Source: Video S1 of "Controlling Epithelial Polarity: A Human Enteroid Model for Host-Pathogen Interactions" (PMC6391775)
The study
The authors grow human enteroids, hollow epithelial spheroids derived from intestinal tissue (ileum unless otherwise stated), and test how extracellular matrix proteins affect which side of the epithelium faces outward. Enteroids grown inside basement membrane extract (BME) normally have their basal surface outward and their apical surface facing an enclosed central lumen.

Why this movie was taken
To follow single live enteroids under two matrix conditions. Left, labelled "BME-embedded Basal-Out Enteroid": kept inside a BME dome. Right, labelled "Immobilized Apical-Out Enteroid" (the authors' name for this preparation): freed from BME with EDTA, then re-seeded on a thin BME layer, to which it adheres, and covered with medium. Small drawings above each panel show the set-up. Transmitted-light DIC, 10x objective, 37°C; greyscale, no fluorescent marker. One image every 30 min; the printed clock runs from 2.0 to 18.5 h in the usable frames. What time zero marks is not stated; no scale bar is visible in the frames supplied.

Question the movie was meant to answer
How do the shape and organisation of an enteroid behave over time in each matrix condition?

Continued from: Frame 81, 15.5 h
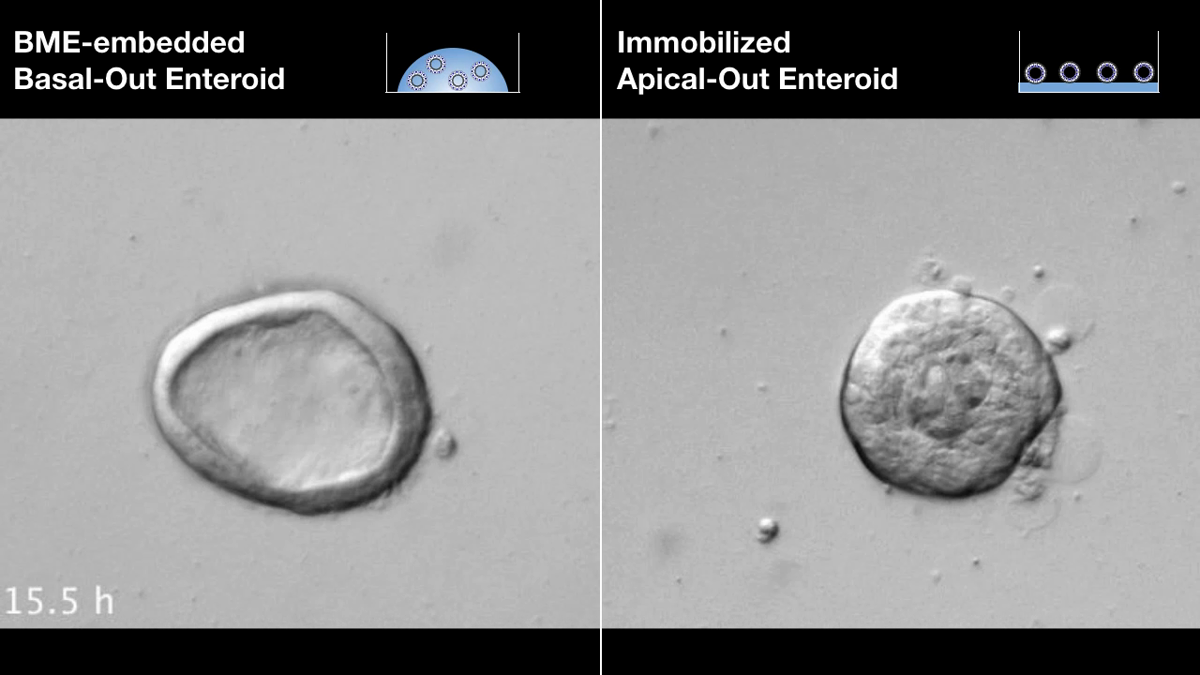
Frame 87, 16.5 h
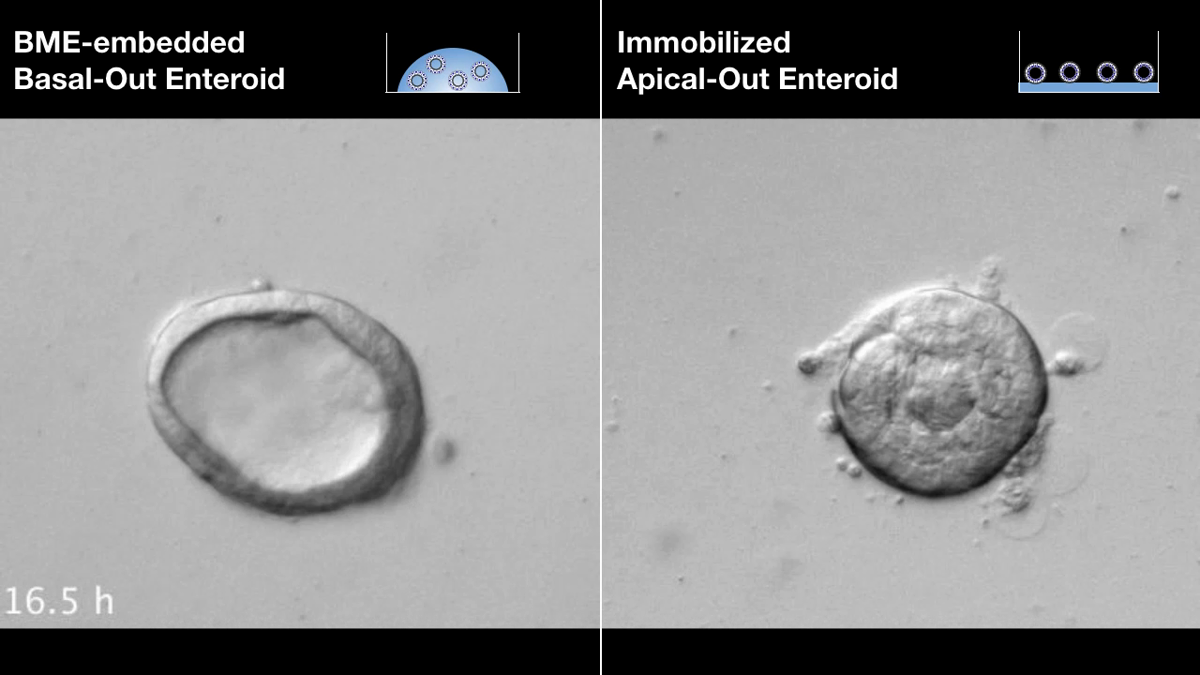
The freed enteroid holds together as a compact ball, but its centre has not blended into one smooth surface. The irregular central patch of 15.5 h becomes rounder by 16.0 h and a sharply bordered core at 16.5 h. The core could be tissue still exposed at an unfinished rim, or cells packed around a collapsed lumen; a focus change could also reveal it.

By 16.5 h a rounded lobe bulges at one flank, and a tapered strand ending in a rounded body extends from the shoulder above. The strand may be cells being pulled out or extruded, or tethered debris. The whole body begins to shift toward that flank, while specks on opposite sides continue to converge on it. Matrix pulled in toward a still-adherent base would bring loose bodies with it: the pair beside the lower flank at 16.5 h is probably the doublet that lay farther off at 16.0 h, so not every attached body need be newly shed.

The embedded enteroid keeps its lumen and seal. Its wall looks thicker on the upper flank at 16.5 h, but the nearby loose body blurs at the same time, so a new focal plane may explain much of that.

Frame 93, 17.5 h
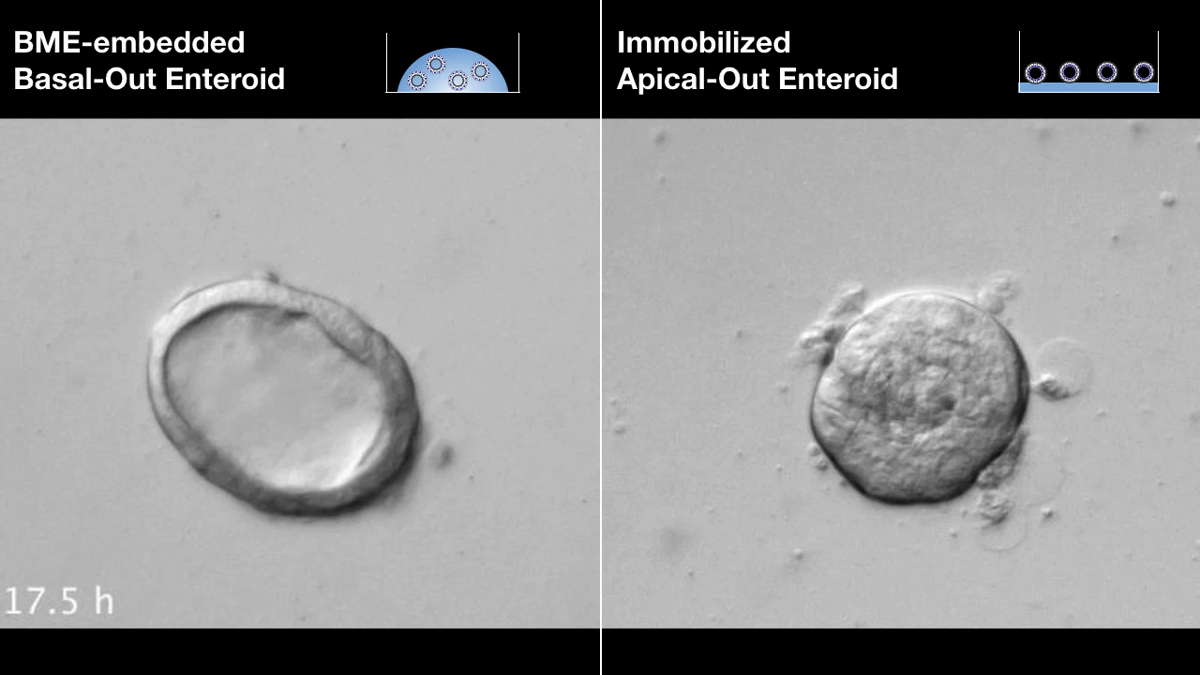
The freed enteroid absorbs its flank lobe and becomes one continuous rounded body again, mostly between 16.5 and 17.0 h. The lobe's boundary disappears, and the sharply bordered core breaks up into an irregular central patch. Adhesion and cortical tension probably draw the folds together, with the fine lines running inward from that flank at 17.0 h being cell borders or residual creases. An eversion rim closing would look like this, but so would a collapsed cyst compacting, and the core has already faded and sharpened once.

The enteroid also moves toward the lobe's flank by about a tenth of its width. The tapered strand becomes a clump against the shoulder largely because the body closes the gap to its tip, which hardly moves at first; recoil of a tether could add to this. Specks on both sides meanwhile approach the enteroid at about 4% of their distance per hour, faster than in earlier hours. Motion toward one side with matrix drawn in from all sides fits cells at the base gripping and contracting the thin layer. Pale vesicles persist without clear new shedding.

The embedded enteroid keeps its open lumen and continuous wall with only slight reshaping, so its seal and polarity axis are probably stable.

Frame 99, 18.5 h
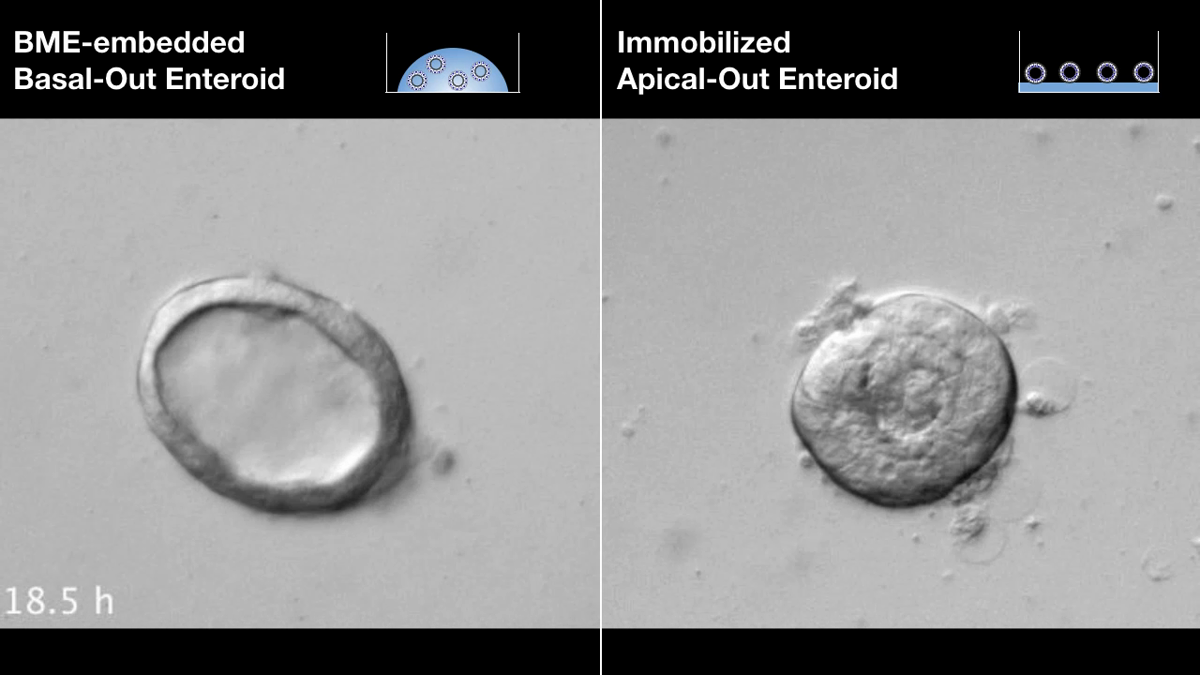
The freed enteroid rounds up further but keeps an internal boundary. Between 17.5 and 18.5 h the indentation at its shoulder smooths out, as expected if cortical tension and cell-cell adhesion are minimising surface. The central patch regains a curved border by 18.0 h and is a distinct rounded core at 18.5 h, so it has not closed over for good. Its repeated return suggests two tissue layers that stay unfused, either an unfinished eversion rim or apical faces pressed together around a collapsed lumen; focus may change how clearly it shows. The body keeps moving toward the same flank and surrounding specks still converge on it. Two specks on opposite sides are now about a fifth closer together than at 12.0 h, so the enteroid probably still has matrix-gripping cells beneath it. Attached bodies persist without clear new shedding.

The embedded enteroid evens out its upper flank, where the thick wall bulging into the lumen flattens, and it stays sealed and open. Matrix all around thus goes with a stable cyst, and matrix only below with early collapse and prolonged refolding. Human ileal enteroids were fully reversed only 72 h after matrix removal in another study (PMC11421016), so incomplete eversion here would be unsurprising. Proving where the apical surface now lies would need markers such as villin and ZO-1.

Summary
Each enteroid is a sealed epithelial sheet whose lumen is probably kept inflated by ion-driven fluid secretion, while basal integrin–matrix contact helps fix its polarity.

The BME-embedded enteroid keeps a continuous wall and an open lumen from 2.0 to 18.5 h, and it grows. Its outline gains nearly 40% in projected area, and its lumen about 70% by 8.5 h while the wall thins. It passes through angular shapes back to an oval.

The freed enteroid starts hollow, thins at one corner by 2.5 h, notches and shrinks by 3.0 h, and is a compact ball by 3.5 h. Leakage plus actomyosin recoil probably explains this speed. A lobe rises from 6.0–7.0 h; tissue on its side gains on the original flank, whose exposed strip narrows and is gone by 14.0 h, when a round collar surrounds a core. Bodies and pale vesicles gather outside from about 12.0 h. From 12.0 h specks around the enteroid converge on it, increasingly fast, while the body widens. Its internal boundary fades and returns through 18.5 h. No open lumen reappears.

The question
The movie answers this partly. It clearly answers for shape: fully surrounded by matrix, this enteroid stays a hollow, sealed, growing cyst (2.0, 6.0, 12.5, 18.5 h), whereas the freed one collapses (2.5–3.5 h), refolds (6.0–14.0 h) and becomes a round body without a visible lumen (15.5–18.5 h).

It does not settle organisation. Fast collapse, then slow covering of the old flank by a round collar, matches the two steps described in MDCK cysts: lumen collapse, then collective eversion (PMC13405224). A fixed apical-out enteroid in another movie from this study likewise has a columnar ring around a packed core. Eversion is thus the better reading, but a folded, collapsed cyst is not excluded, and DIC cannot identify the apical surface. Only one enteroid per condition is shown, and EDTA treatment and handling differ along with matrix, so matrix contact alone cannot be credited with the difference.

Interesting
1. The freed enteroid seems to gather its matrix. Two specks on opposite sides keep their spacing until 12.0 h, then come about 7% closer by 15.5 h and 20% by 18.5 h; specks around the embedded one do not converge. The convergence is clear, the cause uncertain: traction by cells still gripping BME, or a shrinking gel. Beads in the layer, with myosin or integrin inhibitors, would test this.

2. After shrinking to just under 60% of its 2.5 h profile at 6.0 h, the freed enteroid regains nearly its starting width, mostly after 13.5 h as the collar appears and the specks converge. Flattening onto matrix, swelling, added cells or hidden fluid could each contribute. Confocal volumes with EdU labelling would separate these.

3. Its central core repeatedly fades and returns (14.0–18.5 h). Two epithelial layers may stay unfused, at an eversion rim or around a collapsed lumen. A real boundary is likely; its changes are less certain, because focus may contribute. Live z-stacks with membrane and apical reporters, then villin and ZO-1 staining, would test this.

